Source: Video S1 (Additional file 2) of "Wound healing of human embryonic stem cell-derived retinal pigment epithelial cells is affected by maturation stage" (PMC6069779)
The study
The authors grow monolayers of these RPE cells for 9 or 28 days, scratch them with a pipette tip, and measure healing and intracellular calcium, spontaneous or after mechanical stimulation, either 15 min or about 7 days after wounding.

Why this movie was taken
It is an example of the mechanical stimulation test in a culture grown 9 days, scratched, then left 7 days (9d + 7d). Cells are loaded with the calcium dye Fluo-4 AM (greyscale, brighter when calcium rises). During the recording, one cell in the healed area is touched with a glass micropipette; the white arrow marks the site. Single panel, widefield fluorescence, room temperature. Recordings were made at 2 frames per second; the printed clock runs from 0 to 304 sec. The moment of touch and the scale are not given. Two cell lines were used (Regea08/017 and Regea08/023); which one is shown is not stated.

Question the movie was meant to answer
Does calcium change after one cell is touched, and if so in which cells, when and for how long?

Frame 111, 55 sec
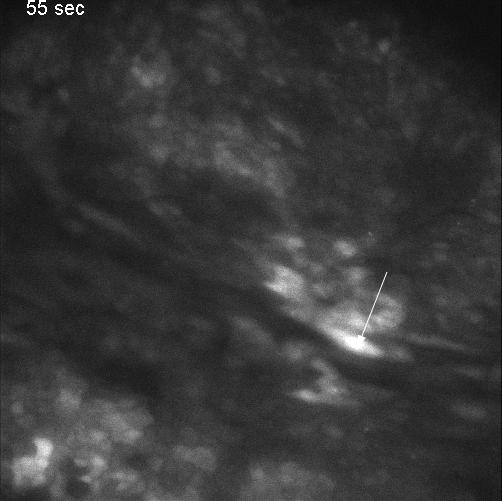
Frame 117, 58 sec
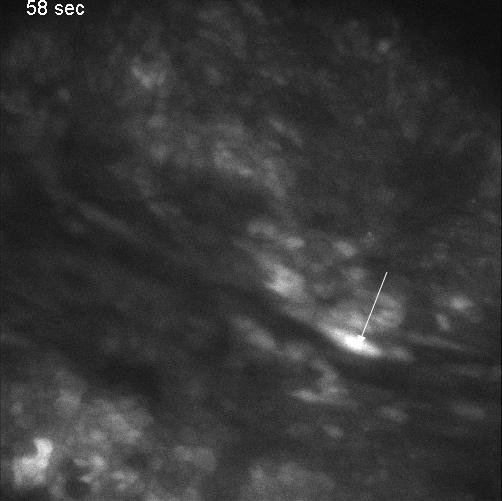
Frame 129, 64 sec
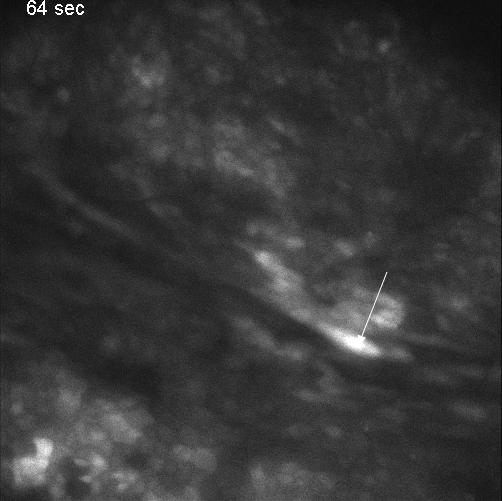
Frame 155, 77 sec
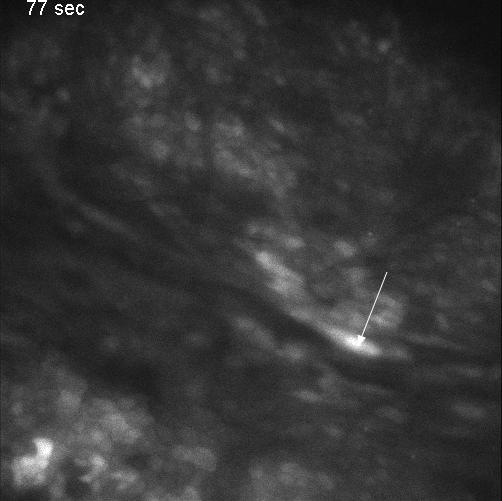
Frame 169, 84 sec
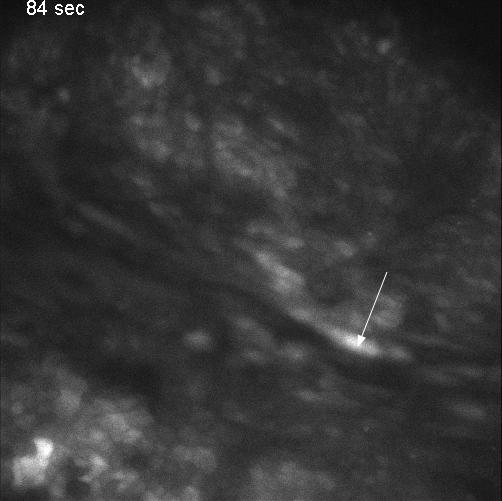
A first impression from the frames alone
The second pulse is more synchronous than the first and has no clear outward front. Seen: cells on both flanks that first peaked over about nine seconds peak again over about six, at roughly 65-71 sec, with no clean near-to-far order. The touched cell shows no matching large surge. Inference: the group may have become briefly coupled, through gap-junctional IP3 or a second ATP release from the responders themselves, so that the wave turns into a shared rhythm. Similar refilling times could imitate this.

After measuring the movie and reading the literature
Touched RPE sheet pulses twice, not in unison
After one cell is touched, most nearby responding spots show a second calcium pulse about 18 seconds after their first; it still tends to run from near to far and is not measurably tighter in time than the first, so this one movie does not show that the cells joined in a shared rhythm.

No test of mechanism was possible: no blocker, no ATP measurement and no second 9d+7d movie. What follows concerns timing in one recording.

When one cell is touched at about 42-43 s, its neighbours brighten within seconds, and many dim and brighten again. The first reader saw this second pulse correctly: 32 of 37 early-responding regions, the touched cell excluded, have one, and 25 of the 27 clear cases survive removal of local glow. There is no drift or frame repetition to imitate it.

The two properties that made it interesting are not borne out. Onset spread is 4.90 s in pulse 1 and 4.62 s in pulse 2; the ratio's 95% interval, 0.71-1.11, includes no change, as it does in every other selection tried. The best six-second window holds 17 of 27 first peaks and 18 of 27 second peaks. The outward order is also kept: near regions still fire earlier (rho 0.56, against 0.75 in pulse 1), on each flank separately, though the gradient is shallower and absent in the outer 12 regions alone.

The simplest reading is that each cell oscillates largely on its own clock. The second onset comes a median of 18.1 s after the first, and the first explains 65% of the variance in the second. IP3 receptor recovery or store refilling as that clock is inference.

Some evidence points the other way. Second onsets are tighter than shuffled intervals would make them: p=0.023 in the main set and 0.002-0.005 when weaker or ambiguous regions are added, but 0.057-0.083 when regions are spaced apart and 0.22 in the 15 strongest. The reader's refutation test, a strictly common interval, is therefore not met. Longer intervals near the touch could produce this without coupling, but this movie cannot separate the two. My neighbour test found no extra likeness, but detects an imposed pull at most 41% of the time, so coupling is unsupported rather than excluded. The touched cell is not clearly silent either: it has a small bump at 62-68 s and is partly clipped.

The older healed culture showed only single peaks near the touch, in weak responses. The paper maps and counts one wave; Figs 6 and 7, Fig S1 and the text checked show no time trace or second pulse. Oscillation after a wound wave is known in corneal endothelium. What is new is only this timing in one hESC-RPE movie. The next step is per-cell masks over all seven 9d+7d recordings.

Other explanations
1. Brief coupling through gap-junctional IP3 (about 15%). For: spread below shuffled intervals, p=0.002-0.08 in most selections; the shuffle test detects a simulated pull in 80-100% of runs, but cannot tell coupling from distance-dependent intervals. Against: spread not shown to fall; p=0.22 in the strongest 15; 0.16 in the strongest 17, 0.20 and 0.30 in inner and outer groups.
2. Second ATP release from responders or the touched cell (about 15%). For: P2 has an outward order, the touched cell has a small bump at 62-68 s, and a few cells first fire late, e.g. (421,287) at 72 s. Against: late firing is mixed with spontaneous events (about 2-10 per 20 s outside the response); P1 predicts P2.
3. Glow from bright cells (about 5%). Against: 25 of 27 survive high-pass. For: a few peak times move.
4. Chance or overlapping regions behind the mild convergence (about 5% as the whole account of the residual; compatible with the main explanation): p rises to 0.06-0.08 with spaced regions.
Drift and repeated frames: not found.

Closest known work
PMC6409003 (opened), nearest: wounded bovine corneal endothelial monolayers; after the wave 64% of responding cells oscillate, with number of peaks depending on ATP and PLC. Same: repeated pulses in single cells after a mechanical wave. Differs: scratch, another tissue; the passages read do not compare the spread of pulse 1 and pulse 2. Left as new: only the timing in one hESC-RPE movie (about 18 s interval, order kept).
PMC4466493 (opened at matched passages): ARPE-19 wave model with gap junctions and diffusing ligand; no second pulse in the passages read.
PMC5226819 (opened at matched passages): model in which gap junctions synchronise calcium oscillations; makes the reader's mechanism possible, does not show it here.
PMC3310865 (listed in a check, not opened): ARPE-19 nanotubes.

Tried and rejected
Per-pixel second-peak map: mixes late first peaks with second pulses. First-pulse width as predictor of interval: rho 0.16, p=0.42; trough depth: rho -0.69 but partly built in. Pulse 3: four regions. Late first responders as a second front: confounded by spontaneous events. Neighbour-residual test as evidence against coupling: withdrawn, power at most 41%. Dropping late region 29: convergence p=0.0006, but SD ratio 0.83 still includes 1 (0.67-1.06).

